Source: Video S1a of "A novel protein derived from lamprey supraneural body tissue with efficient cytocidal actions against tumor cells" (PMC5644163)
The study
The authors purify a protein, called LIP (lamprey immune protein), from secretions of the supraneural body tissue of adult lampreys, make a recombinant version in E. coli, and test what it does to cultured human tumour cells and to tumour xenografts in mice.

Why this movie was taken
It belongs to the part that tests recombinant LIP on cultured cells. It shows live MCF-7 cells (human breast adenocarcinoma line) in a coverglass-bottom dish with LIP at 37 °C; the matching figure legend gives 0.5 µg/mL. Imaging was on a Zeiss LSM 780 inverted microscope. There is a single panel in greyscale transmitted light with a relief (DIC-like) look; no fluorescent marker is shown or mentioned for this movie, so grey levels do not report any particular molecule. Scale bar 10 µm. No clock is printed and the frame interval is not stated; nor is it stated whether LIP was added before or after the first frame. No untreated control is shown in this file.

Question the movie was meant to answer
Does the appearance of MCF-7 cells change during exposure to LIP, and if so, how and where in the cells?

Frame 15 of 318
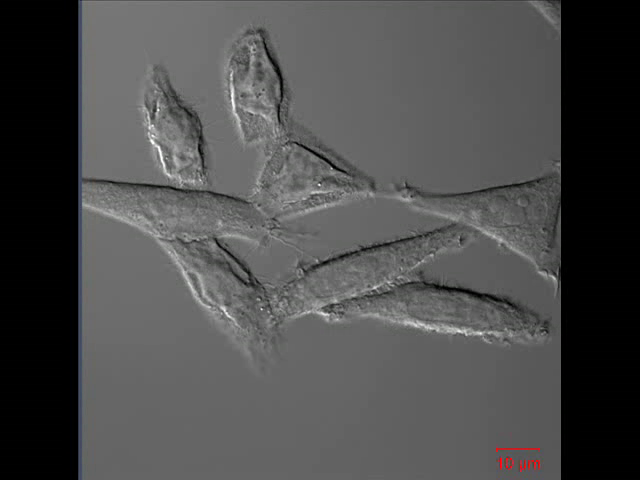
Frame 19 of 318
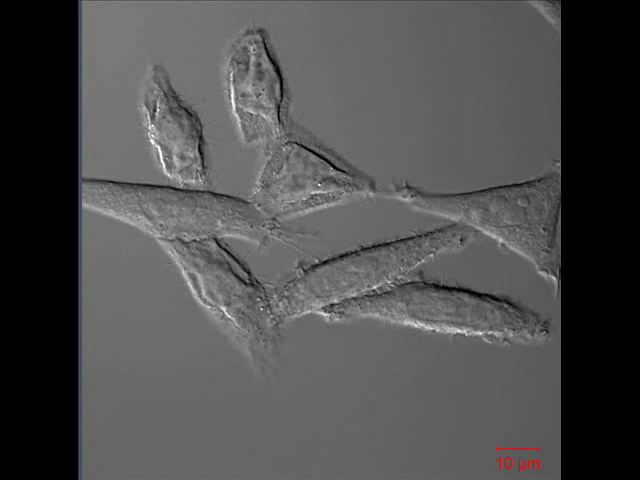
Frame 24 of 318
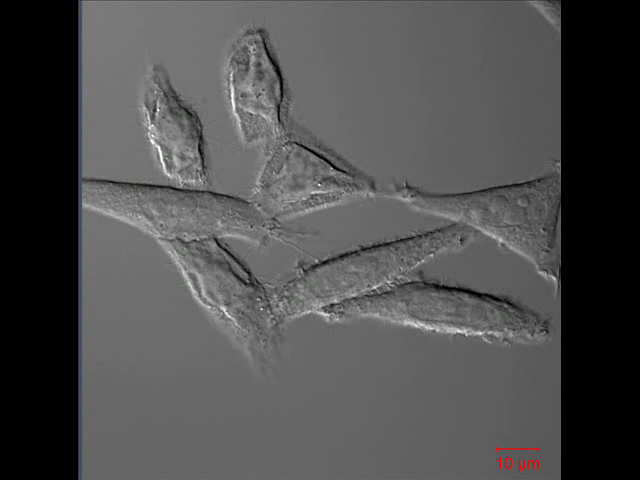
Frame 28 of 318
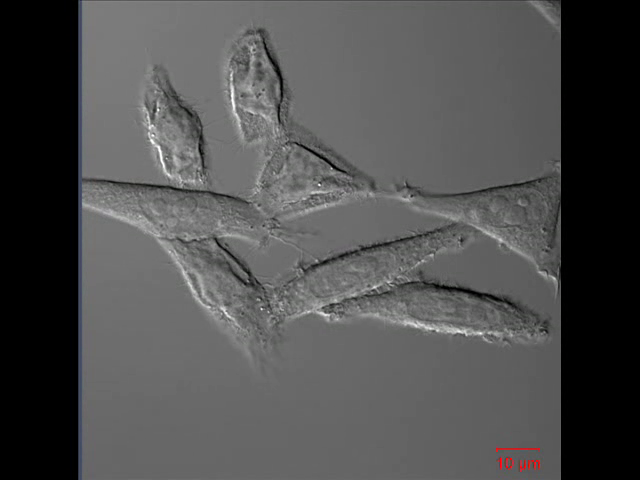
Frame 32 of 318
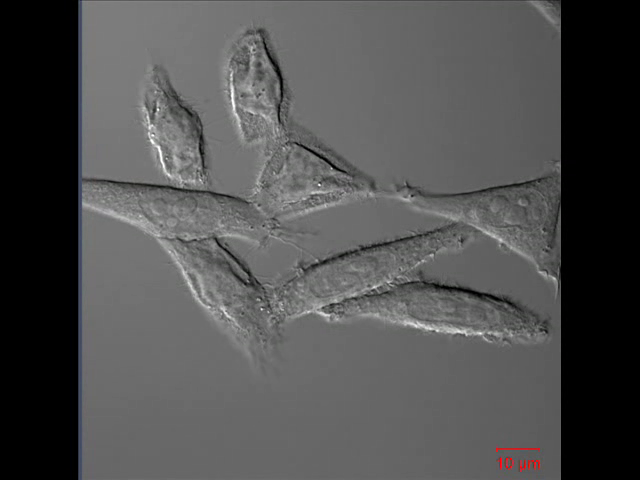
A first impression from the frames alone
The cells that collapsed early are the last to bleb; those that kept their contours bleb first. Seen: the four cells ridged at 15-40 (two upper cells, triangular cell, lower-left spindle) show their first clear blebs only from about 188 to 253. The four that kept their shape bleb earlier: horizontal and right-hand cells by about 108, fringed cells by about 176. With four cells in each group the separation is complete. Inference: one hidden cell property may set both responses, such as cell height, cortical tension, membrane reserve, ion and water permeability, or number of LIP-binding glycans. Alternatively, passing through shrinkage and refilling may delay blebbing. The notes describe both events but do not link them. Eight cells are few, and bleb visibility depends on cell height and focus.

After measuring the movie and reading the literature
Cells that crumple first are last to bleb
In one film of eight breast cancer cells given a lamprey toxin, the four that briefly crumpled at the start (4 of 4) grew membrane bubbles later than all four that kept their shape, but with one film, focus jumps and no buffer-only control the reason is unknown.

What was not testable comes first. The claim needs cell height, a buffer-only addition, labelled LIP and a second field of MCF-7 cells; the paper's files contain none of these. The one available substitute, the K562 movie, gave no link (41 cells, p>=0.14), though its radii are noisy and its cells are round.

What is seen. Eight MCF-7 cells are smooth at first. In the next distinct image (frame 13) four of them, the two upper cells, the triangle and the lower-left spindle, are crumpled. They stay so for five images and are smooth again at frame 44. Both changes fall on the two largest discontinuities of the film, with image shift or background change. Ridge scores are 12.5-16.8 in these four and 6.6-9.6 in the rest, with a faint ridge in the lower fringed cell.

By eye, all four uncrumpled cells bleb first (frames 101-107, 107, 163-169, 169-176) and all four crumpled cells later (188, 201-219, 207-213, 251-257). Exact p is 0.029, for a grouping chosen after looking, in touching cells. An automatic perimeter score did not reach significance (0.57, p=0.14); it also responded to edge shifts and neighbours' blebs. So the first reader's order is confirmed by eye in this film, and no further.

What it means is open. Fig. 3b labels the same eight cells, as in frame 1, "PBS" and the film's end "rLIP". I infer that liquid was added between the first two images, so the collapse may be handling or osmotic and not a LIP effect. The late cells are mostly more compact, and three of the four show crisp nuclei later; the exceptions are the right-hand cell, compact as far as it is visible, and the spindle, whose interior settles as early as in the uncrumpled cells. A shared difference in height or spreading is my best guess at 40%. Focus jumps coincide with the upper-left onset and the triangle's large blebs, but gradual growth in the upper-right cell and spindle shows that optics are not the whole story. A direct delay by shrinkage is less likely, since the strongly ridged upper-left cell blebs first of its group.

The source text searched and Figs 3, 4 and 8 report blebbing but neither the ridges nor the link. The nearest paper opened, PMC4395349, has shrinkage promoting blebs without a toxin. Searches found no such order. A small, confounded association worth a control, not a claim.

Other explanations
1. Detection effect of focus and cell height, about 20% as main cause. For: two of the four late cells have onset or large blebs at refocus jumps (188, 257). Against: upper-right and spindle blebs grow gradually between jumps.
2. Chance, about 20%: eight touching cells, one film, grouping chosen after looking; automatic scoring p=0.14; no link in K562.
3. Shrink-and-refill itself delays blebbing, about 10%. For: complete separation. Against: no dose-response within the collapsed group; no correlation in K562.
4. Different LIP binding per cell, about 10%; no label in the film, untested.
The collapse itself probably reflects liquid addition or mixing (osmotic or mechanical) and cannot be ascribed to LIP: complete at one jump, static for five images, gone at the next jump. Inferred.

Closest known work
Nearest opened: PMC4395349 (opened at keywords). Same: adding solution shrinks cells and blebs occur. Differs: hyperosmotic cryoprotectant, shrinkage itself promotes blebs; no toxin and, in the passages read, no order between crumpled and uncrumpled cells. What is left as new is only that order, 4 against 4 cells.
PMC5644163 (source, searched passages): same film; blebbing and lysis, no link. 
PMC6537362 (opened at keywords): LIP binding and structure, swelling and bursting; no per-cell timing found. 
PMC7914786 (opened at keywords): small pore-forming toxins and monocytic cell resistance; no hit on this order. 
PMC8292836 (opened at keywords): LIP on lung cancer cells; no relevant hit. 
PMC4807848 (summary only): excess surface stored in bleb-like protrusions.

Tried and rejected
Automatic perimeter onset: went against the claim (p=0.14) but not specific. K562 radius tracking: many first fits wrong, filtered to 41 cells, no link with later change; larger cells appeared to shrink more (rho -0.48), which may be regression to the mean. Interior coarse contrast as a nucleus clock: confounded by ridges and focus, and it falls in the lower fringed cell. Repeated frames explain the stepwise film but not the order between cells.

